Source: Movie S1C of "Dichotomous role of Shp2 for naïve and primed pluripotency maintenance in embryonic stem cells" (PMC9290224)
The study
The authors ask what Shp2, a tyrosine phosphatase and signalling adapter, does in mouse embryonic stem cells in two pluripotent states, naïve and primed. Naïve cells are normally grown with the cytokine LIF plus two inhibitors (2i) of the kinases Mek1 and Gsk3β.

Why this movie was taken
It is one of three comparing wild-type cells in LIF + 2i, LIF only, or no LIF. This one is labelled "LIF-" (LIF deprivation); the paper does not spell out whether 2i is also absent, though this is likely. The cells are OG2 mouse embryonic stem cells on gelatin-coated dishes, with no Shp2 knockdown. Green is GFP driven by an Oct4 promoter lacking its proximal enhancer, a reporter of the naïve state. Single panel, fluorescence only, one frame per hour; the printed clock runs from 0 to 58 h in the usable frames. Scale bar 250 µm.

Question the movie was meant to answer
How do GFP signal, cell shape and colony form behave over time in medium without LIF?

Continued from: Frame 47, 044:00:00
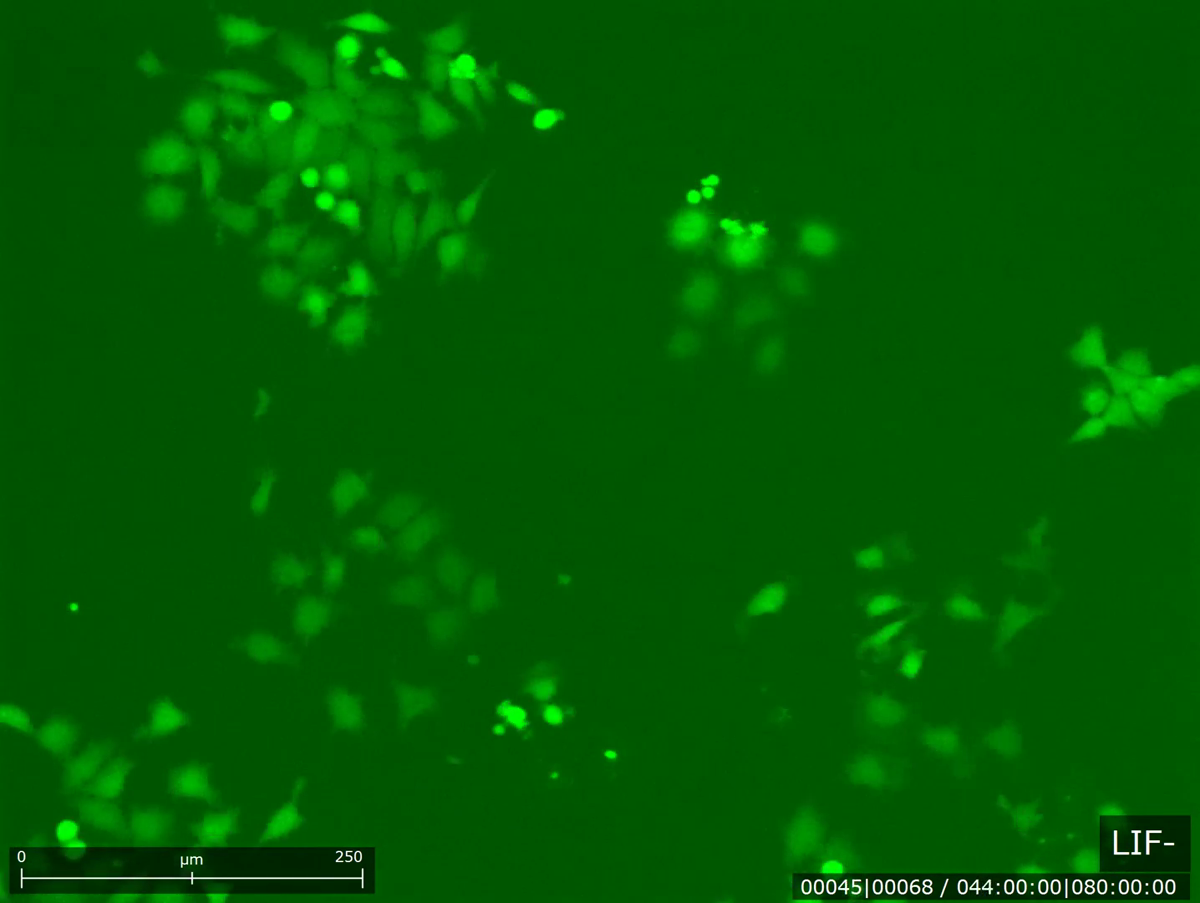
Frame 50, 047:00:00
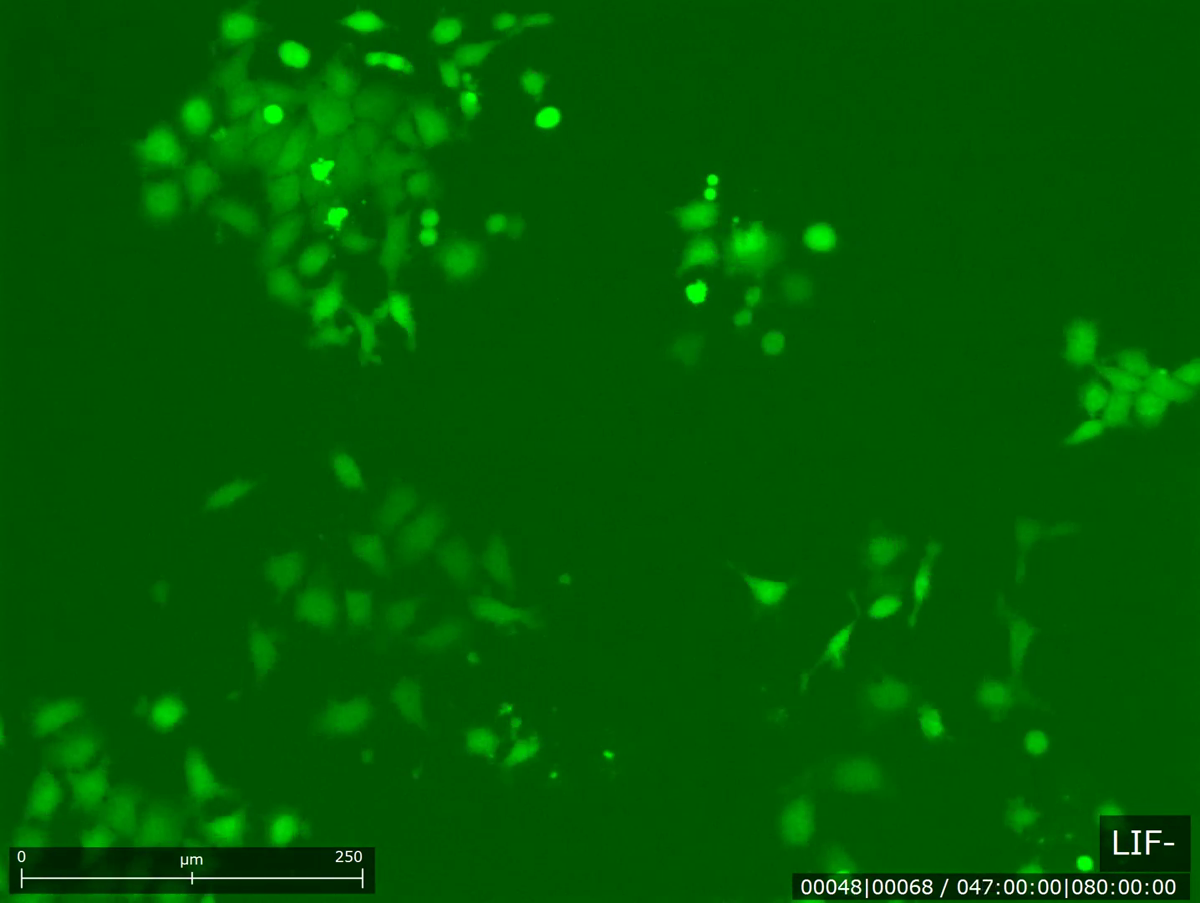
The stem cells are still dividing, but mitosis may now be followed quickly by death, and the survivors are becoming more elongated. In the upper-central clone, a broad cell became two spheres by 45 h and two respread daughters by 46 h. The cell below rounded at 45 h but turned lumpy and has stayed so for an hour, probably dying. A dim lower cell has rounded too, yet it holds only about a third of the GFP in the rounded right-hand cell of the same group. It is also smaller, but rounding should have brightened it, so its dimness is a low reporter content and not just thinning.

In the top colony, the four central spheres respread by 45 h, then two bright cells in the same place blebbed in turn, at 46 and 47 h. These are probably daughters undergoing apoptosis soon after division, though neighbours could be responsible. Two margin spheres unchanged since 44 h are unlikely to be in normal mitosis.

Lower-right cells are now mostly slender with long processes, and the top colony's lower edge has split into pointed cells, fitting continued loss of cohesion. Left of centre, the body under the faint slivers has become a detached spindle. Most surviving cells keep the naïve reporter, but its amount now clearly differs between cells of one group.

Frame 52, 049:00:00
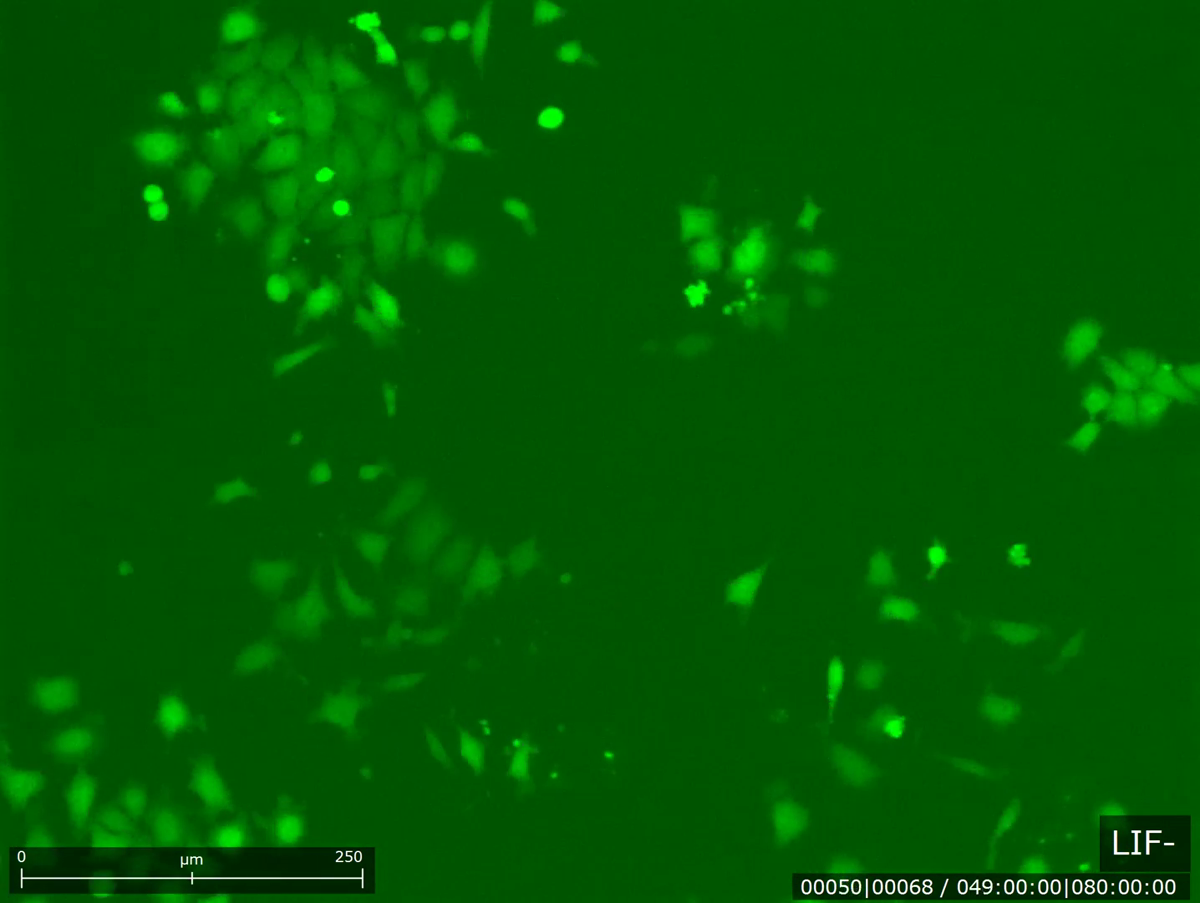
The stem cells are dividing and dispersing at once, because daughters respread as separate cells. In the clone left of centre, a lower cell was a touching doublet at 48 h, and an hour later its likely daughters are thin spindles roughly 50 µm apart. A detached cell above it rounded at 48 h and is now two small cells, so escaped cells still cycle. The upper-central clone's right-hand sphere also became two spread cells. Its dim sphere became a touching doublet at 48 h with the same total GFP, so a reporter-poor cell is alive and can divide.

At the top colony's lower edge, a spindle and a smaller cell have pulled clear into the gap, probably by protrusion outpacing weakened cadherin adhesion. The colony's centre and the right-hand patch remain closely packed, so dispersal is mainly at margins.

Death continues: a thin lower-right cell rounded by 48 h and is now a blebbed cluster, probably apoptotic. The colony's blebbed bodies have become small, compact remnants, supporting death.

Surviving spread cells keep the naïve reporter, but total GFP in the field has stopped rising since about 40 h, and the typical spread cell holds roughly 40% less than a day earlier. Flattening should not change a cell's total, so dilution is now probably outpacing new synthesis, with smaller cells and deaths contributing.

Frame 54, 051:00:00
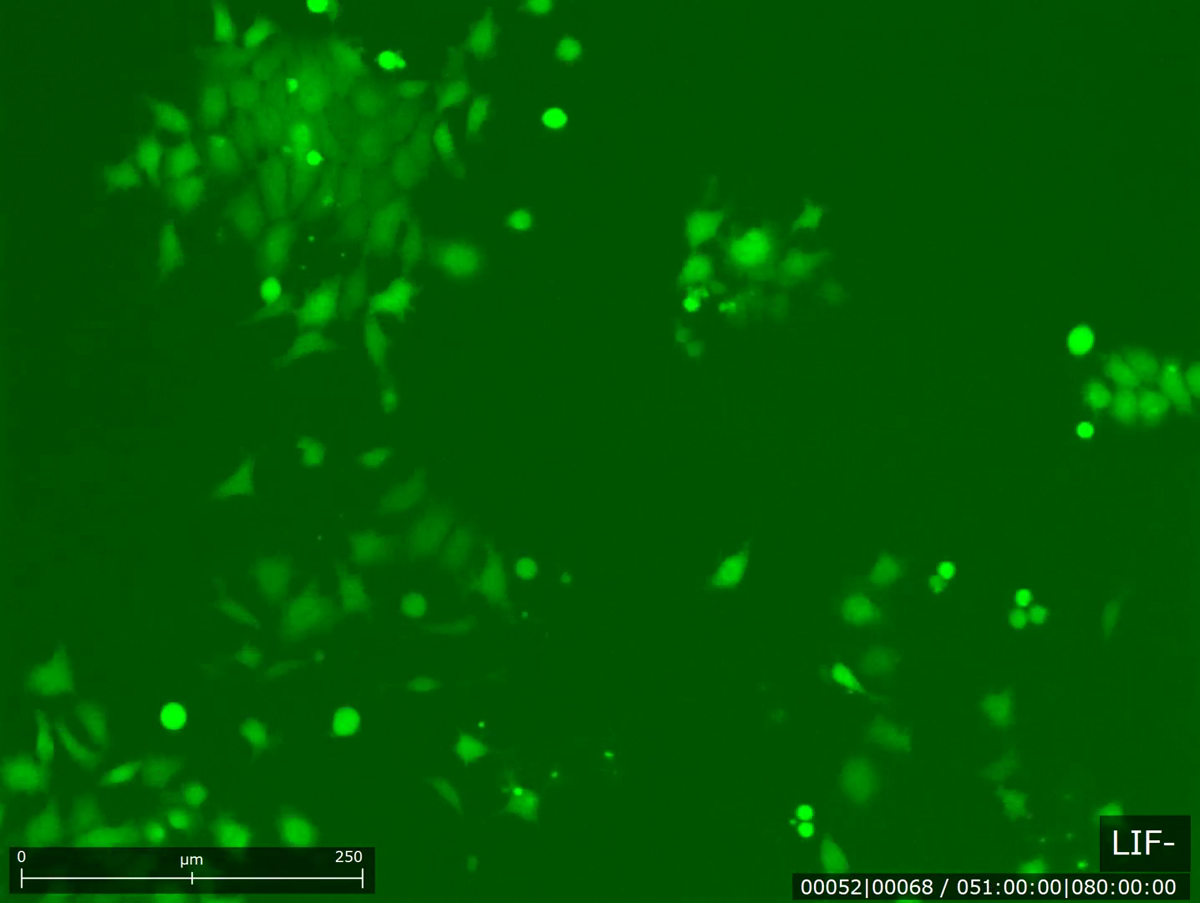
The stem cells pass through another division wave at 50 h, and daughters respread within about an hour. On the top colony's right margin, a flat cell became a sphere and then two slender cells; its left margin and centre, and the lower-left group, did much the same. Rounding outcomes again differ: at the right-hand patch, an upper cell swelled into a bright 23 µm sphere, probably mitotic, while a lower one shrank to about 13 µm for an hour, probably dying. The upper-central blebbed cluster has also shrunk, supporting apoptosis.

Left of centre, two cells have rounded yet remain dim beside spheres elsewhere. Thickness alone predicts brightening, and each holds well under half the GFP of the bright sphere just below the clone. They therefore carry less reporter, partly because they are smaller, and otherwise through dilution, lower promoter activity or leakage if dying. This matches the dim cell that divided in the upper-central group, so reporter-poor cells now appear in at least two groups.

The spindle that had pulled clear of the top colony has drawn back to its edge, and the smaller cell now nearly touches a colony cell's process, so that separation was reversible.

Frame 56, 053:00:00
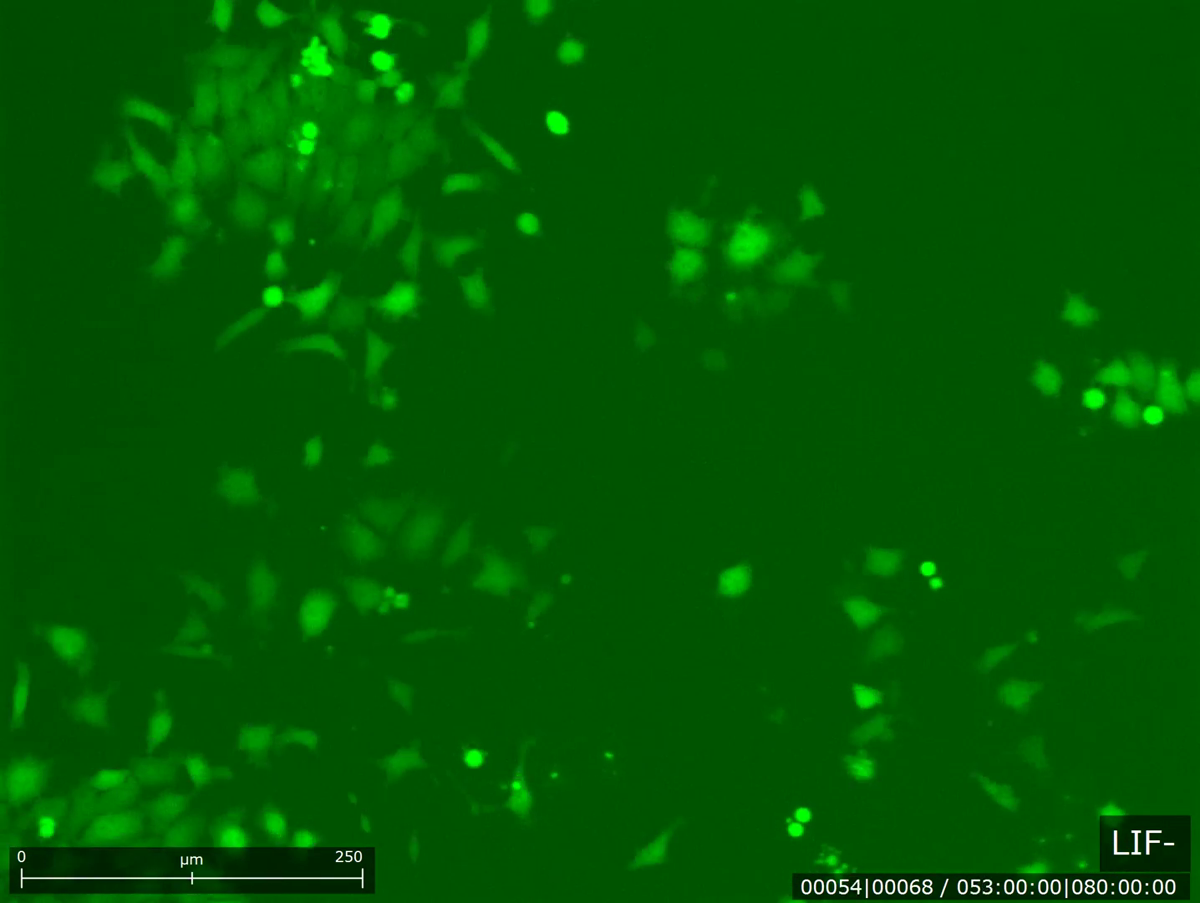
The stem cells are dispersing largely through division: daughters respread as separate cells, often about 50 µm apart, without re-forming contact. The right-hand patch's 23 µm sphere became two cells lying outside it, both lower-left spheres gave way to spread daughters, and a top-colony margin cell passed through a doublet into two. Even the upper-central clone, long clustered, now has two faint cells beyond its lower edge, probably daughters of a small doublet. Weakened cadherin adhesion and renewed protrusion would explain this.

The two dim rounded cells left of centre took different paths: one fragmented, probably by apoptosis, while the other was apparently replaced by two faint spread cells. For that one, leakage from a dying cell is unlikely, favouring lower GFP content through dilution or reduced promoter activity.

The patch's 13 µm sphere vanished, supporting death, and bright bodies now cluster in the top colony, suggesting another apoptosis. Most spread cells keep the naïve reporter.

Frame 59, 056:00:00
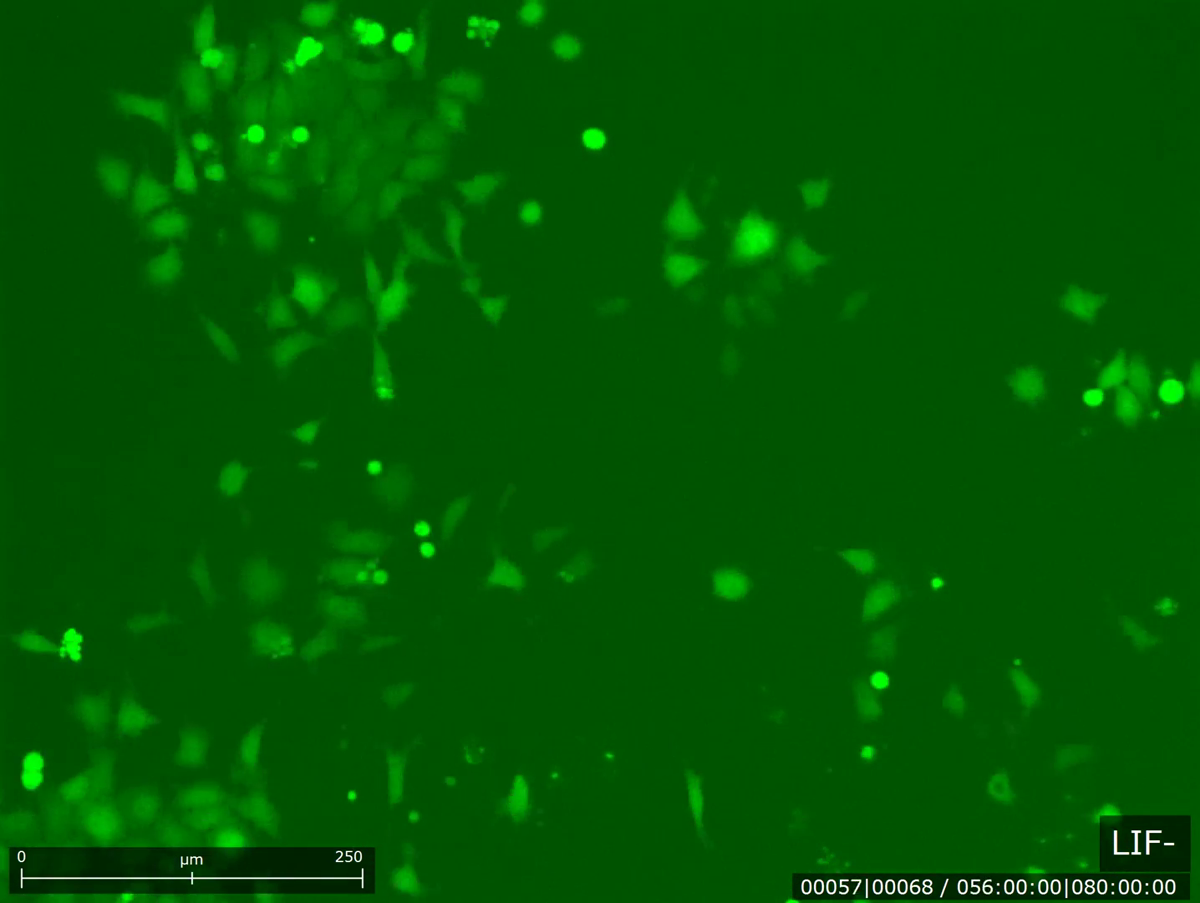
The stem cells are still dividing, but rounding now often ends in death. In the lower-left group, a spread cell rounded by 54 h and was a blebbed cluster an hour later; a cell right of the top colony rounded at 55 h and had fragmented by 56 h. Both courses fit apoptosis or failed mitosis. Left of centre, a rounding cell gave two bodies about 10 µm across that have not respread, perhaps dying daughters. Several older spheres have vanished, leaving specks, which supports death.

Division still succeeds: a doublet at the top colony's lower edge became two likely spindle daughters by 55 h, and a new lower-left doublet formed by 56 h.

A cell below the top colony has stretched towards a bright body, now at its tip, through contact, uptake of debris or its own blebbing.

One faint cell below the upper-central clone moved about 30 µm away in three hours, so low GFP does not mean dying. Most spread cells keep the naïve reporter.

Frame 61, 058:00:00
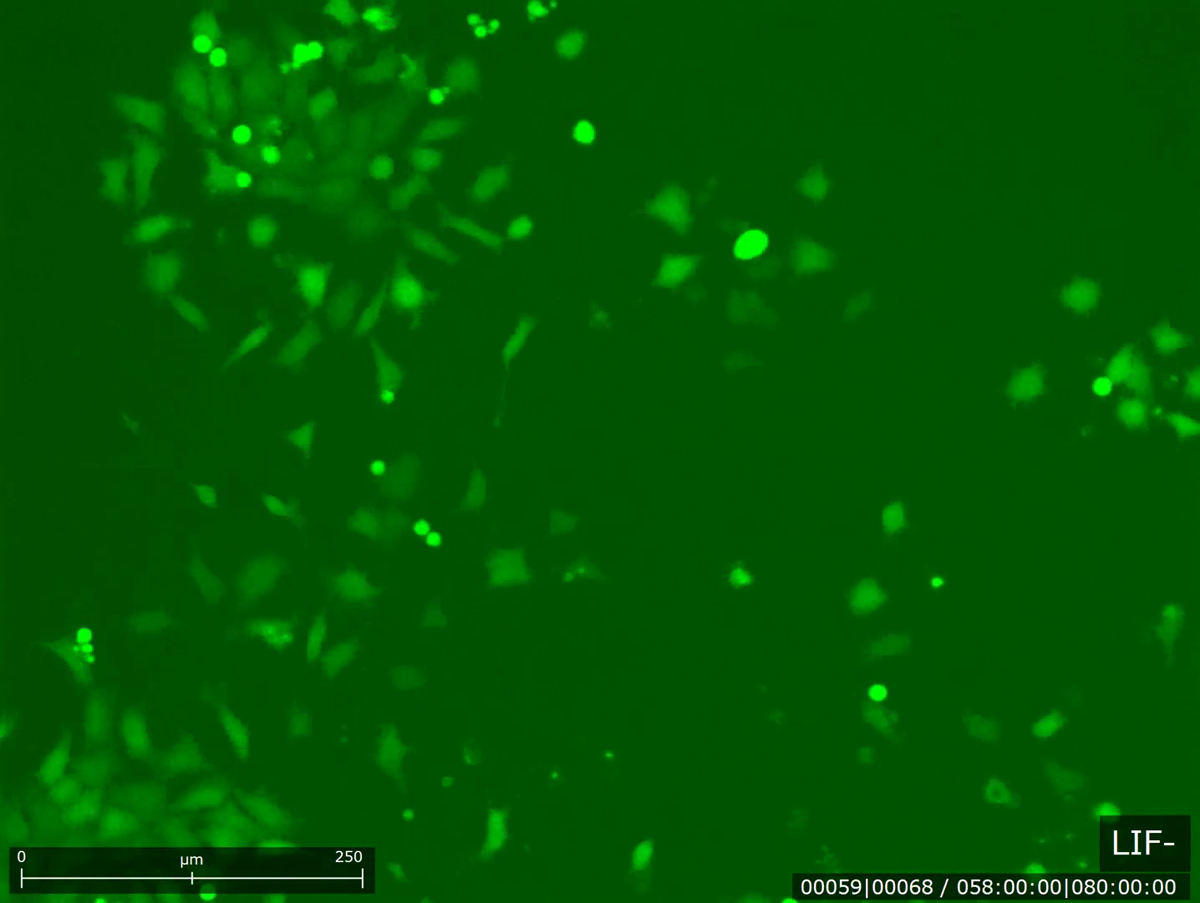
The stem cells end the usable movie still cycling, dying and dispersing. The detached cell above the clone left of centre became a touching doublet by 57 h and two slender cells about 55 µm apart by 58 h. The right-hand patch's large sphere was probably mitotic too, as two spread cells now lie near its former place. The lower-left doublet has also respread.

The lone lower-central cell went from spread to fragments within an hour and is now a small remnant, so apoptosis is likely. The upper-central bright cell has rounded into a smooth oval, its fate unknown. The paired bodies left of centre still have not respread, favouring death.

Below the top colony, the cell with the bright tip remains spread, and the lower-left blebbed cluster now sits against a spread cell too, so living neighbours are probably contacting or engulfing apoptotic bodies.

At 58 h most surviving spread cells retain the naïve reporter, but total GFP in the field has fallen about 10% since 53 h. In the companion movies it more than doubled from 40 to 58 h with LIF + 2i and rose by about a quarter with LIF only, so reporter output is probably falling here, although deaths and cells leaving the field contribute. Flat, spindle-shaped cells also appear with LIF only, so lost cohesion cannot be credited to LIF withdrawal alone.

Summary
Naïve stem cells normally stay compact and keep Oct4 transcription running through its distal enhancer, supported by LIF-Stat3 and 2i. Here nine GFP-positive cells or small clusters attached and spread in the first 8 h, then divided into flat, gapped clones by 16–23 h. Cells rounded, brightened, divided and respread, often within 1–2 h. From about 22 h daughters often settled apart, and angular or spindle cells left colony margins, although some contacts re-formed. Weaker cadherin cohesion with stronger protrusion and substrate adhesion probably explains this, but neither was measured. The right-hand dome stayed compact until about 29 h and opened by 38 h. Likely apoptosis began at about 30 h and was frequent from 39 h, beside continuing division, so clones turned over as they grew. Most surviving spread cells still carried the naïve reporter at 58 h, but at a lower level: total GFP in the field stopped rising at about 40 h and fell about 10% from 53 to 58 h, and a typical spread cell held roughly half its first-day GFP.

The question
The movie answers much of this. Compact groups at 0 h became flat clones by 23 h, strung-out cells by 35 h, and scattered spindle or polygonal cells by 47–58 h, with packed areas remaining in the top and lower-left colonies. GFP was not switched off across the population, but it declined. Brightness of single cells varies with thickness; whole-cell and whole-field totals should not, so dilution, with reduced reporter production and cell loss, is likely. Cells that lost GFP would be invisible. In the companion LIF + 2i movie most groups stayed compact mounds and total GFP more than doubled from 40 to 58 h. With LIF only, colonies also flattened, shed spindle cells and contained blebbed bodies, yet total GFP rose by about a quarter. Losing 2i may therefore drive much of the shape change, while the flat and then falling GFP distinguishes this condition. With one field each and 2i status uncertain, this is a comparison, not proof.

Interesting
First, colonies may disperse through mitosis: daughters often respread about 50 µm apart (48–49, 52–53 and 57–58 h). In other work, naïve sisters stay joined by cytoplasmic bridges long after division, and abscission speeds up on leaving the naïve state (PMC7594744), so earlier severing may free them. I am moderately sure of the dispersal, not of the cause; tracking sister distances with bridge and E-cadherin reporters, with and without LIF and 2i, would test it.

Second, rounding increasingly ended in fragmentation (39–40, 46–47 and 54–58 h), suggesting mitotic failure or lost survival signalling. Some stem cells are known to undergo apoptosis when LIF is withdrawn (PMC4701481), but likely dying cells also appear in both companion movies, so the cause is uncertain. Histone-H2B and caspase-3/7 reporters, with caspase inhibition or restored LIF, would separate these.

Third, reporter content diverged between cells. In the upper-central group at 47 h, a rounded cell held about a third of the GFP of a rounded neighbour and then formed a doublet; two cells left of centre were similarly poor at 51 h. Cells may leave the naïve state at different times, or differ in size and starting GFP. The difference is clear, its cause a guess. A destabilised GFP with a constitutive nuclear marker, then Nanog, Klf4 and Fgf5 staining by clone, would test this.

